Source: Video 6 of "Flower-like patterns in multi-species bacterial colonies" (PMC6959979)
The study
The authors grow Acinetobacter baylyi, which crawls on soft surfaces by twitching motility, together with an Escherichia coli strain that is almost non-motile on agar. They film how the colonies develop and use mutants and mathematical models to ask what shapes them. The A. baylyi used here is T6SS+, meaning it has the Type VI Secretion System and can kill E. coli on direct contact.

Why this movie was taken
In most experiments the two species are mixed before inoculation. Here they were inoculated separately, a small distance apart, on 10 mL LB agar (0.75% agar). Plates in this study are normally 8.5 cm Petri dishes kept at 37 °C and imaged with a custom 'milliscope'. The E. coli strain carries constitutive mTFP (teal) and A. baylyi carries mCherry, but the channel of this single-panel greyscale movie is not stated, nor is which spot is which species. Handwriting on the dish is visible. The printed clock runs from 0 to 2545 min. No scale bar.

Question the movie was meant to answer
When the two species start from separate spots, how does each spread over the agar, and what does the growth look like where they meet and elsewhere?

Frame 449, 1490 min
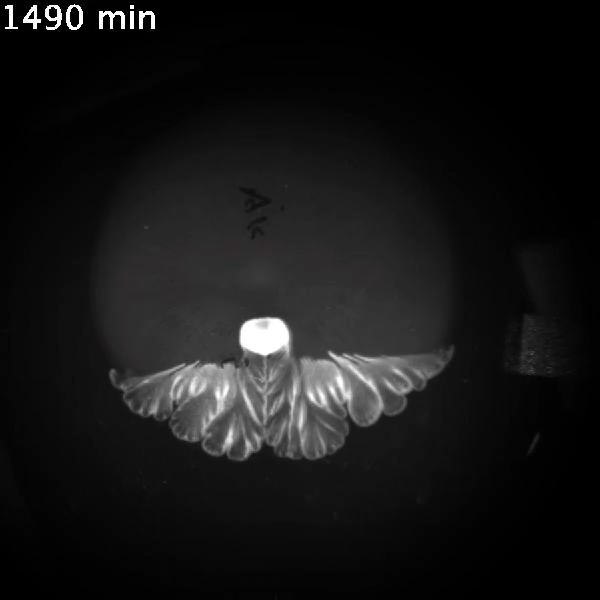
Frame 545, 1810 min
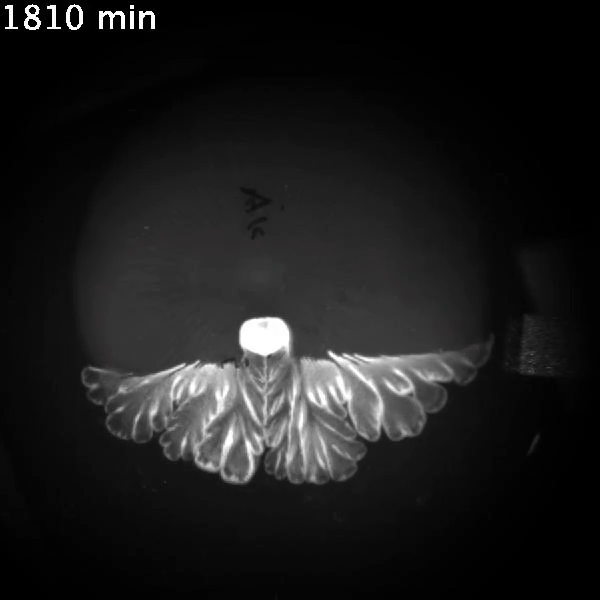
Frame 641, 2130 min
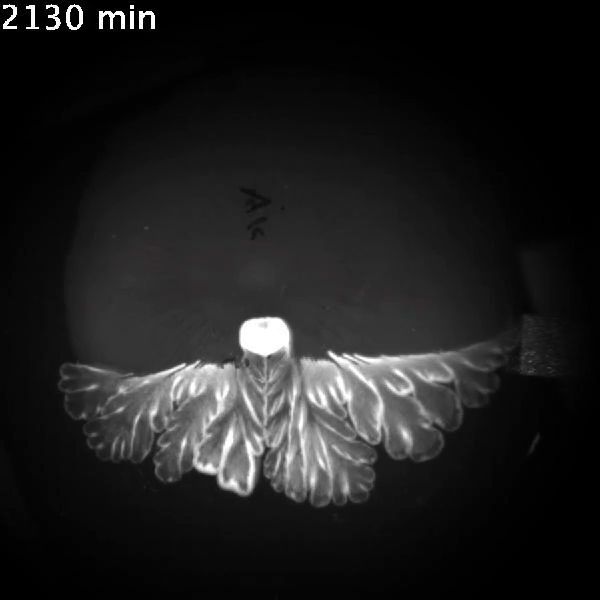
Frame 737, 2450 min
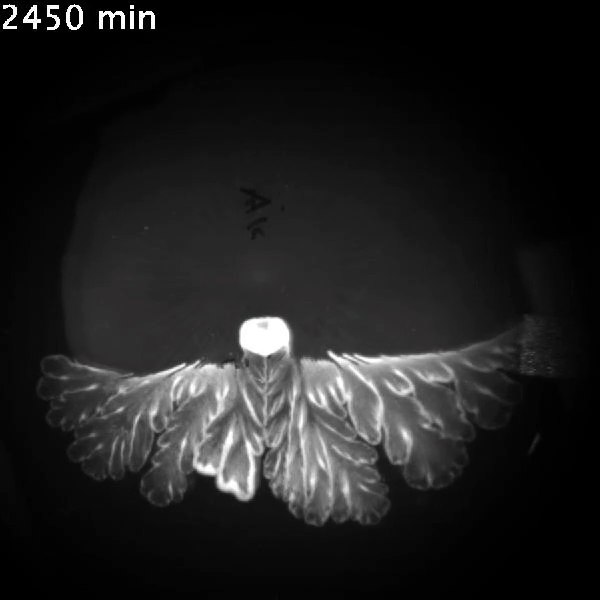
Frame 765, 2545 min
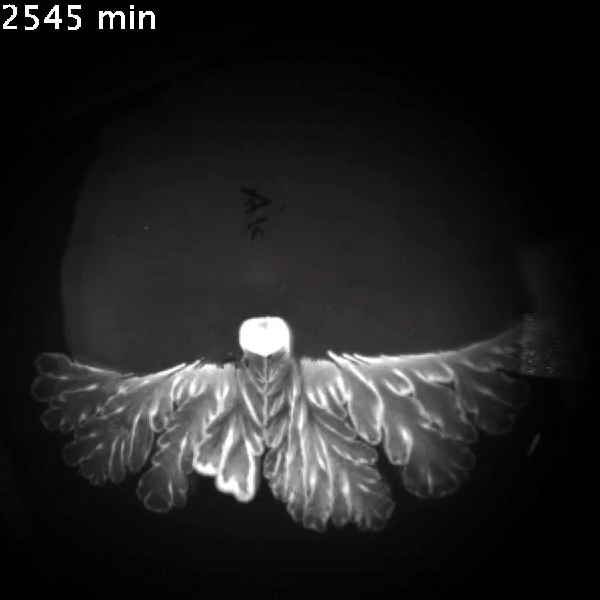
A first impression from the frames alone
A petal gains a thick E. coli rim while still leading, and stalls only later; E. coli may have locally displaced its carrier. Seen: the rim is already thick and bright by about 1670–1745 min, while this petal is at or near the leading position until about 1890 min. It then flattens, dents and almost stops by 2130–2545 min, and its outer neighbour also develops a thick rim and lags. The order argues against stalling as the first cause of accumulation. It also shows that a heavy load does not stop the front at once, which suggests a threshold. Inference: the petal may stall because too few A. baylyi remain in its edge to pull it, so E. coli wins the edge and loses its transport. Local depletion or shading by neighbours remains possible.

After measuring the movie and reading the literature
Two overloaded petals nearly stop; neighbours pass them
In one colony where crawling bacteria carry non-crawling E. coli outward, two neighbouring petals gathered ever more signal, taken to be E. coli, on their rims and slowed gradually to a near stop, while less loaded fronts beside them kept going.

The test that would decide the cause, A. baylyi at the stalled rim, cannot be run on this single-channel movie, and there is no replicate. A second test, load before slowing, holds in only 1 of the 2 petals.

When A. baylyi crawls outward it carries E. coli on its edge, and in Video 6 this makes a fan of petals. The first reader noted a petal whose rim thickened while it still led, and which stalled later. That is largely right. Two adjacent petals, 2 of 7 tracked tips, grow thick bright rims and almost stop while fronts on both sides go on. An independent edge detector finds this as the only wide stalled stretch in the part of the front searched.

Still leading refers to position. In speed, the focal petal kept pace with the other sectors until about 1700 min and then slowed smoothly as its rim brightened. Rim excess came about 90 min before speed loss, 1710 against 1800 min, with thresholds I chose. There is no sign of a load threshold. The neighbour, which the reader placed second, stalled first; its speed fell at 1665 min and its rim rose at 1740, although that rim had been brighter than average for hours while it moved nearly normally. The stalled stretch then extended through the focal petal toward the seam, not outward. Rims went on brightening after the stop, so much of their final brightness came later.

At the end the focal tip creeps at 0.4-0.6 px/h by half-maximum and the neighbour at about zero; the free edge of the E. coli spot moved at about 0.46. That spot was being touched by A. baylyi for part of the time, and the paper's pure E. coli hardly spreads. The speeds are of the same order, no more. This allows the idea that E. coli wins the edge and loses its ride, but strong drag would look the same, and the paper's model holds both effects.

The source paper already says that E. coli gathers at the front, slows it, and gathers more where it lags. It describes clefts and branches. Figure 1a shows thick-rimmed petals at 3 days, without a time course. Its simulation shows no wide stall in my tracking, and Video 1, shorter and on softer agar, does not clearly show one. Coupling of load and speed was weak in the other sectors here. Six searches found no report of it.

I commit to the known drag feedback run to a near stop in these two petals (55%). What is left as new is one event on one plate.

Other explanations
Probabilities overlap; causes may act together.
1. A. baylyi depleted in the rim (the reader's version), about 25% as a distinct main cause. For: final speed of the order of E. coli alone; mCherry dark where E. coli branches are dense in Figure 2 supplement 1. Against: those are branches, not a stalled tip; untested here. In the paper's phase-field model push comes from A. baylyi, drag from E. coli and both share one carrying capacity, so the two are not separable by brightness.
2. Stall first, accumulation after: about 15% for the focal petal, about 50% for the neighbour. For: neighbour order (1665 vs 1740 min); rims brighten long after arrest. Against: focal order; neighbour rim already bright early.
3. Nutrient loss, drying or shading, about 20% as contributor. For: all fronts slow; the stall extends toward the seam. Against: adjacent fronts at similar radius continue; rim signal keeps rising.
4. A sector with altered motility or growth, about 10%; untestable here.
5. Imaging artefact, under 3%.

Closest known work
Nearest: PMC6959979 (source, opened). Same: accumulation, drag, feedback, slow lagging regions. Differs: it describes undulations, concave cusps and branches; its correlation is from 9.5-11.5 h of another movie. Left as new: near-stop of 2 whole adjacent petals, its time course, and its extension toward the seam, in one plate.
PMC12376047 (opened, passages): non-motile Pseudosulfitobacter on gliding Cellulophaga; carrier viability down over three orders after 10 days on rich medium. A rider harming its carrier; no petal, speed or load time course found.
PMC13293705 (opened, passages): non-motile Sphingobium carried on a Cupriavidus front; no stalling found.
PMC9849799, PMC8397704, PMC9535858: not opened, abstract openings only. Six searches: checks.

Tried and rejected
Threshold reading: not supported, slowing is smooth. One load-speed rule for all fronts: not supported. Exact match of final speed to E. coli alone: withdrawn; focal and neighbour differ and the control spot was touched. The first two Video 1 trackers failed as background light changes after about 1040 min, and the first simulation crop was wrong; not used. Some control tip tracks in a check jump (half-max up to 8.6 px/h) where the detector moved off a ridge, so sector means are used for comparison. The a check edge detector recovered the stall in the main movie (positive control) and found no stalled run above 4 deg in Video 1 to 1240 min; at 1320 min runs of 6-8 deg lie at 292-320 deg, unverified, and a positive rim-speed correlation there suggests unreliable tracking. Its simulation part ran out of memory and was redone in a check.

